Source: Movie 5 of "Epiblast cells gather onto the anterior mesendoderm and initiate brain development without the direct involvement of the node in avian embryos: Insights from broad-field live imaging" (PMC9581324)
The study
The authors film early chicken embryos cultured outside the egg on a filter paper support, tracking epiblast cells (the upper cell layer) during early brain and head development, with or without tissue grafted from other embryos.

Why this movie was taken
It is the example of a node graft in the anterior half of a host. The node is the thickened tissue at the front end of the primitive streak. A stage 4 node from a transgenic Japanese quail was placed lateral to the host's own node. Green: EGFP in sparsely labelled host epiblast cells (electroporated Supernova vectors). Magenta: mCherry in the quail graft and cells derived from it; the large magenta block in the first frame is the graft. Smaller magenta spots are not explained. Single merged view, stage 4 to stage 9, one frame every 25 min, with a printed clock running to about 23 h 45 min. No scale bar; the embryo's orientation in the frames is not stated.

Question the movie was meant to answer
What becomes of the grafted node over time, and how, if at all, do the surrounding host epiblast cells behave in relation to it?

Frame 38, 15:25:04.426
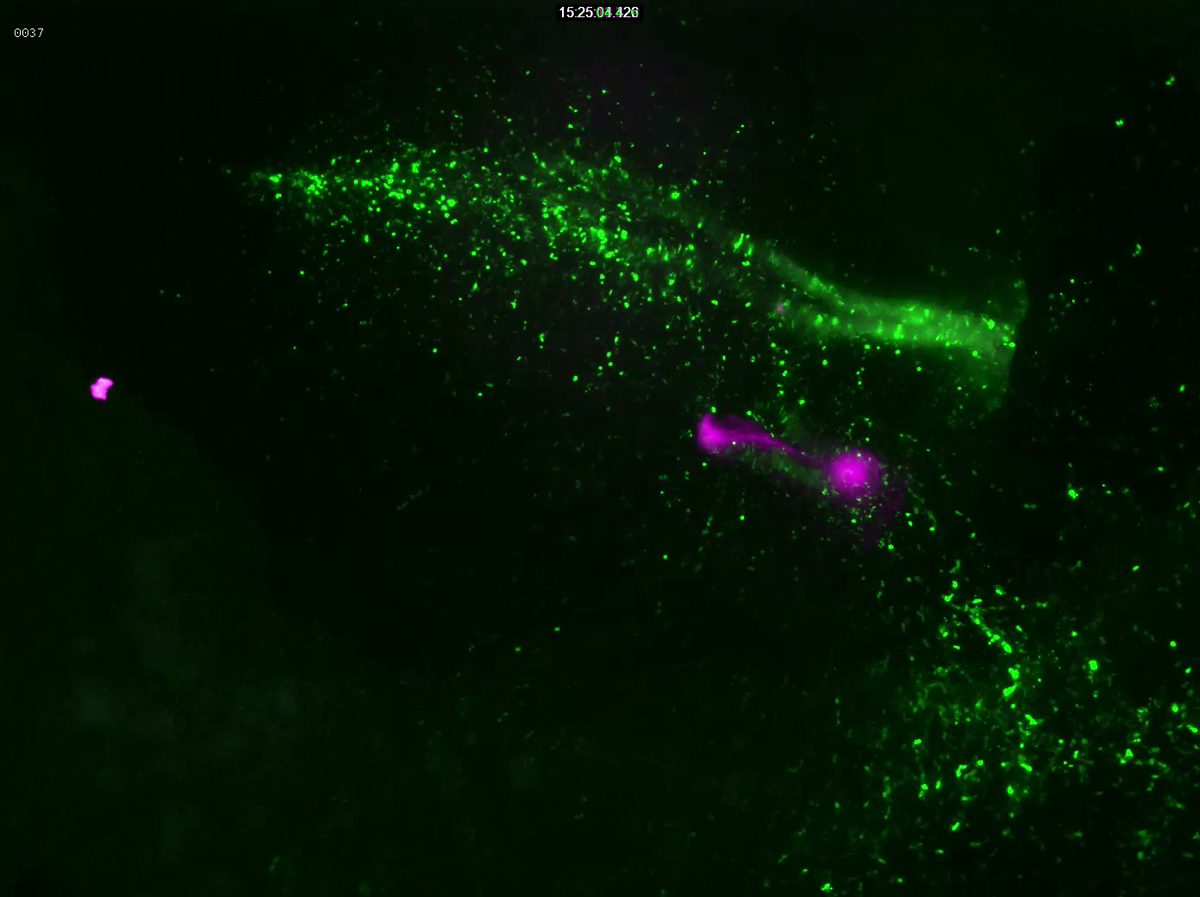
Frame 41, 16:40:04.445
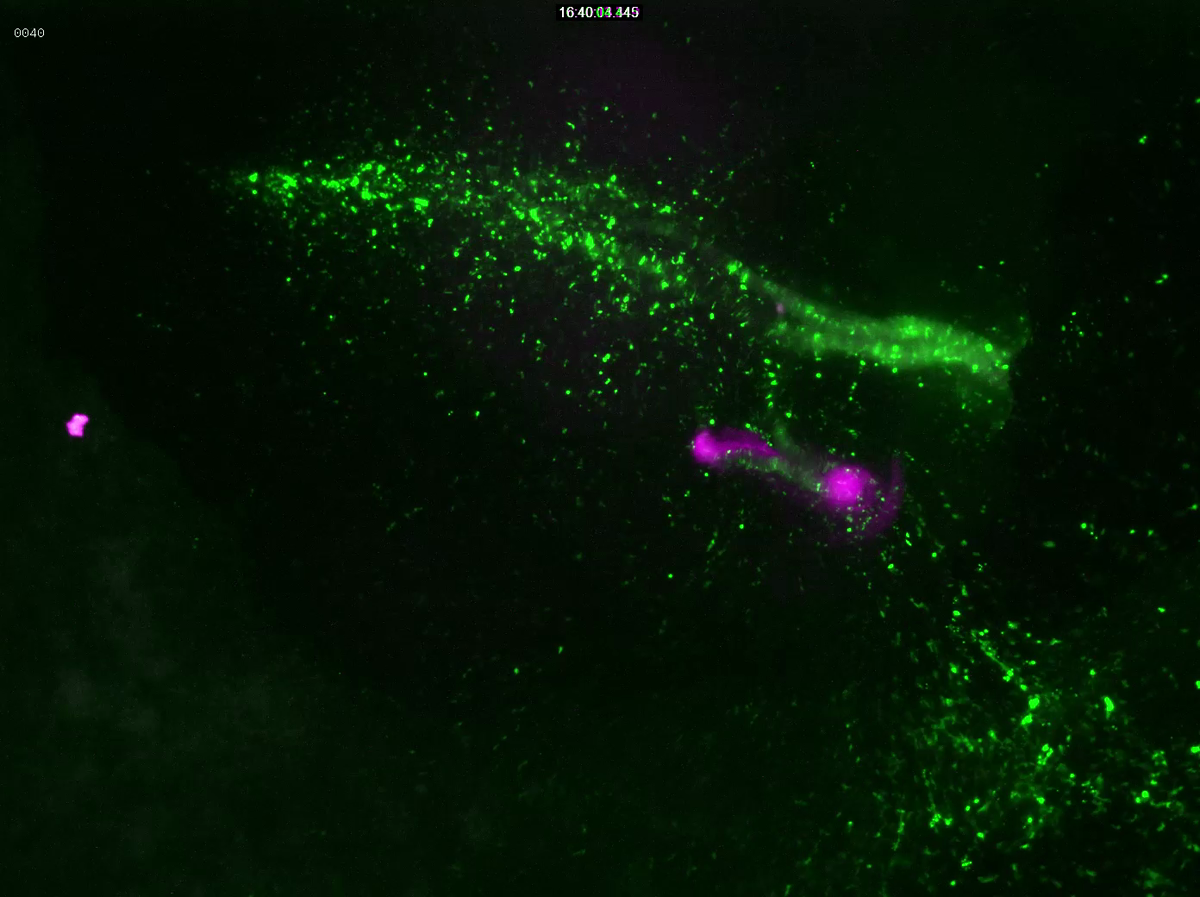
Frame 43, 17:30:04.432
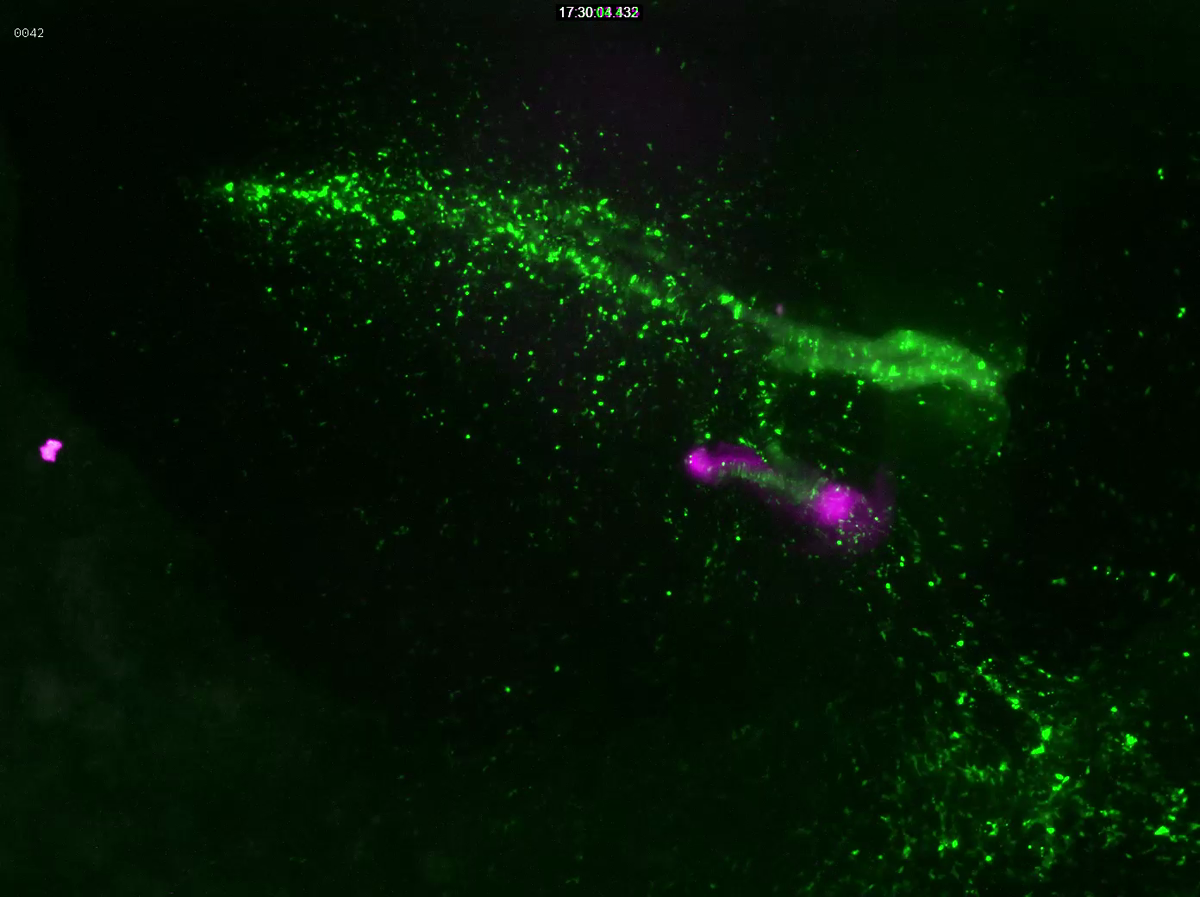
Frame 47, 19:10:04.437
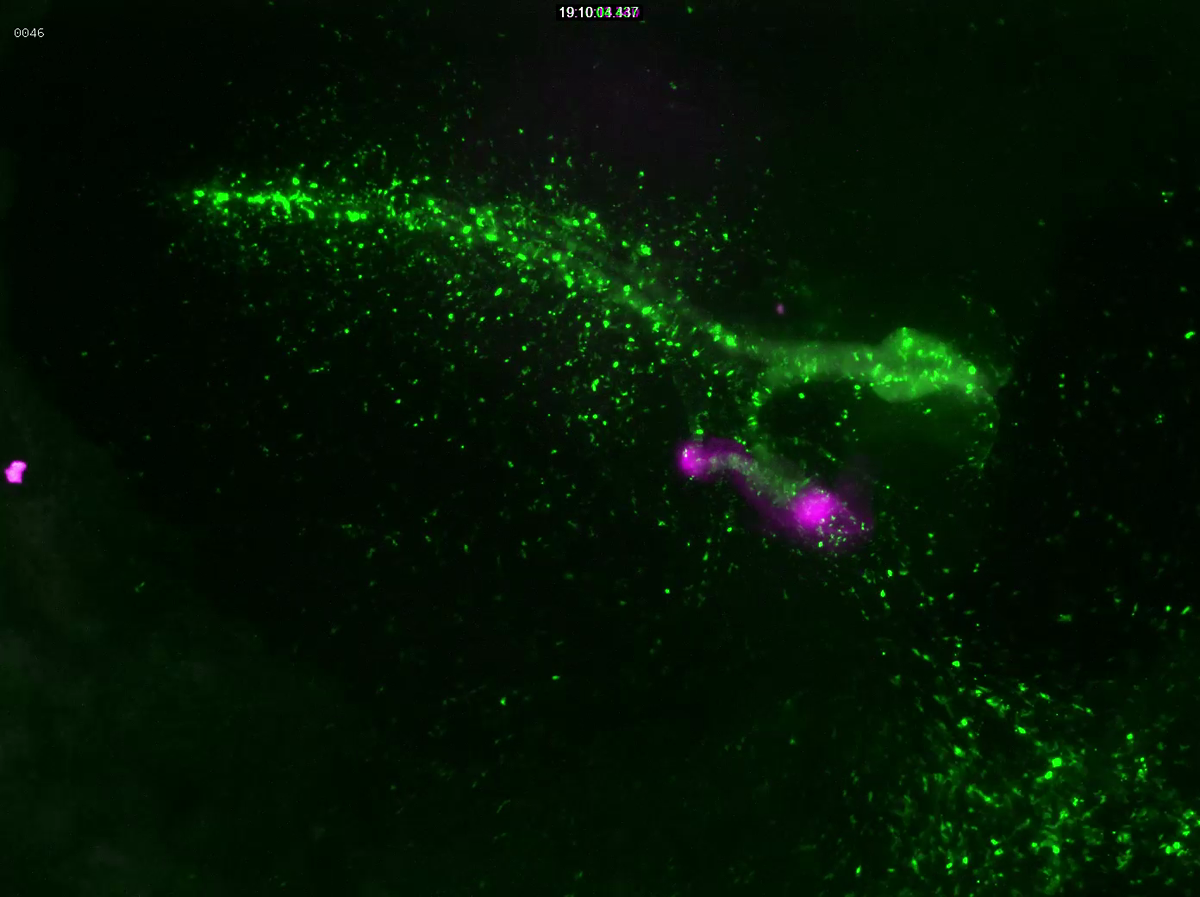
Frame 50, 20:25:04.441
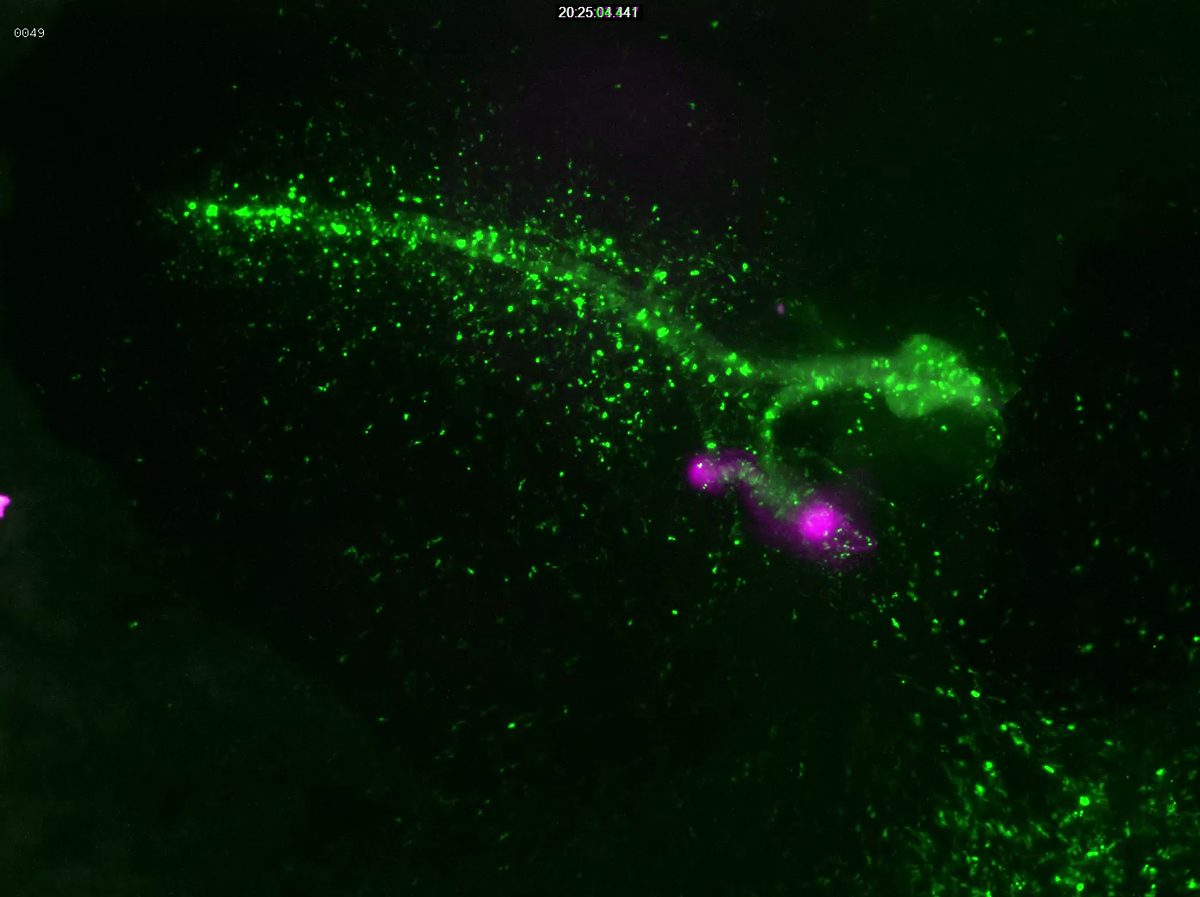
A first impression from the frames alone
The host's near neural fold may be rerouted into the second axis, so the shared trunk is bounded by one fold from each axis. In the frames, the host folds form a fork. The far arm runs on into the trunk, while the graft-facing arm stays short and ends where cells lead toward the graft. The later ridge leaves the host tube tangentially from this near arm. By the last frames a thin dark gap separates ridge and tube near their meeting point. My notes read loss of the fork as tailward closure. Another reading is that the near fold never closed there but was redirected to the graft. The trunk plate would then lie between the host's far fold and the second plate's border-facing fold. Neural plate edges must be continuous around a forked plate, so this topology is plausible. Fold identity is inferred.

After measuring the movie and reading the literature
Host neural fold edge bends toward second brain
In one chick embryo given a second head organiser, the edge of the host's brain plate on the graft side seems to continue along a ridge into the second brain rather than down the trunk, and that ridge is built from cells lying between the two brains, not from the host fold's own cells.

What happens to the edge of the host's brain plate where a graft-induced second brain joins it? No marker or section is available, so fold identity and cause are untested, and the one repeat available argues against a lasting effect: in Movie 6, 16 of 16 near-arm and junction cells end in the host tube.

Normally two neural folds run side by side from head to trunk, as in Movie 2. In the node-grafted embryo the far fold does this. The graft-facing fold fades about 200 px behind the head tip, to roughly 0.4-0.8 of the far side's signal, against 0.8-1.4 in Movie 2. The first reader's fork is real.

A ridge then appears between near arm and second axis, forming one arc with the arm by frame 50. Tracking shows its origin. Of ten spots in or beside the near arm, nine stay in the host wall or ridge base; two other patch sizes give 17 of 18 and 15 of 15. All fifteen spots ending in the descending ridge came from the column of ectoderm between host and graft. Seven of them narrow from 9.4 to 2.3 px across as the column halves in length. The fold's cells are not rerouted; its line is carried on by other cells. Behind the fork, far-side cells reach the trunk band in 8 of 8 or 10 of 11 cases, near-side cells in 1 of 8 or 1 of 12, depending on the axis drawn; Movie 2's two sides are alike (12 of 47, 9 of 35). Starting distance may explain part of this.

The best reading is a forked plate with a continuous edge at the junction. Movie 6 shows it for a time: the near arm runs into the headward edge of a broad bridge, whose tailward edge runs into the trunk. It then closes past the fork, leaving 16 of 16 bridge cells in a side branch. So the fork is seen in 2 of 2 grafted embryos, a lasting diversion in at most 1 of 2.

Other evidence against: the valley-to-peak ratio goes 0.50, 0.98, then 0.76, so the fork almost closed before a shallow gap re-appeared, and tilt could cause that. The trunk draws into one band, so one fold from each axis could hold only at the junction.

The source and parent papers report fusion at the posterior end and show this junction in Figure 5A, without tracing folds or the ridge's cells in what I read. A continuous edge is nearly required of any forked plate, which limits its surprise; the ridge's local origin is the useful part.

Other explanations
(a) Ordinary tailward closure, ridge a separate bridge touching a closed host tube (about 0.25). For: valley fills 0.50 to 0.98 by frame 49; Movie 6 ends this way, 16 of 16 near-arm and junction cells in the host tube. Against: in Movie 5 the ridge is continuous with the near wall, and only 1 of 8 or 1 of 12 near-side cells reach the trunk band.
(b) Surface-ectoderm crease or head-fold edge pulled taut as the two heads approach (about 0.15, partly compatible with the favoured reading). For: sparse column cells gather into single file; no marker; the parent paper reports the two axes approaching and the host axis bending toward the graft. Against: diffuse glow continuous with neural walls; the Movie 6 bridge is a broad plate.
(c) Near-arm cells carried into the second axis (below 0.05). Against: 9 of 10, 17 of 18 and 15 of 15 at three patch sizes stay.
(d) Uneven label, depth overlap, saturation. Could explain the dim stretch or the shallow late gap, but not the arc, the ridge-cell convergence or the transient repeat in Movie 6.

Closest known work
Nearest opened: PMC9017232 (passages read; its supplementary figures S8 and S11 not seen). Same embryo and movie. It reports separate neural plates that "eventually fused", or two heads fused at the secondary brain's posterior end (n=12); the host axis bends about 15.6 degrees toward the graft (n=26). Same: junction, approach of axes. Left as new: continuity of the near fold's line with the ridge, ridge origin from the intervening column (15 of 15), and the near/far asymmetry behind the fork.
PMC9581324 (passages read): same finding, less detail.
PMC6849862 (passages read): conjoined-twin review; secondary fusion of neural folds and crowding of axial primordia; no live fold tracing in chick.
PMC12133752 (passages read): Otx2 overexpression unzippers closed chick midbrain/hindbrain; resembles only the late gap, different cause.
PMC2762894, PMC13192143, PMC13380968: search hits, not opened. Y-shaped neural plates in anterior duplications are recalled, not tested here.

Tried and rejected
Ridge as displaced near-arm cells: rejected (9 of 10, 17 of 18, 15 of 15 stay). Whole trunk bounded by one fold from each axis: dropped, as Movie 5's trunk draws into one band and Movie 6's has its own two edges. Late gap as proof of an open fork: dropped; near-closure at frame 49, shallow re-opening. Lasting diversion as a general rule: dropped after Movie 6 counts. Fork-position scan along the axis: too noisy for a speed. A check stopped partway and was finished; a check returned nothing and was rerun in lighter form as a check. Literature searches for fold topology gave no match.

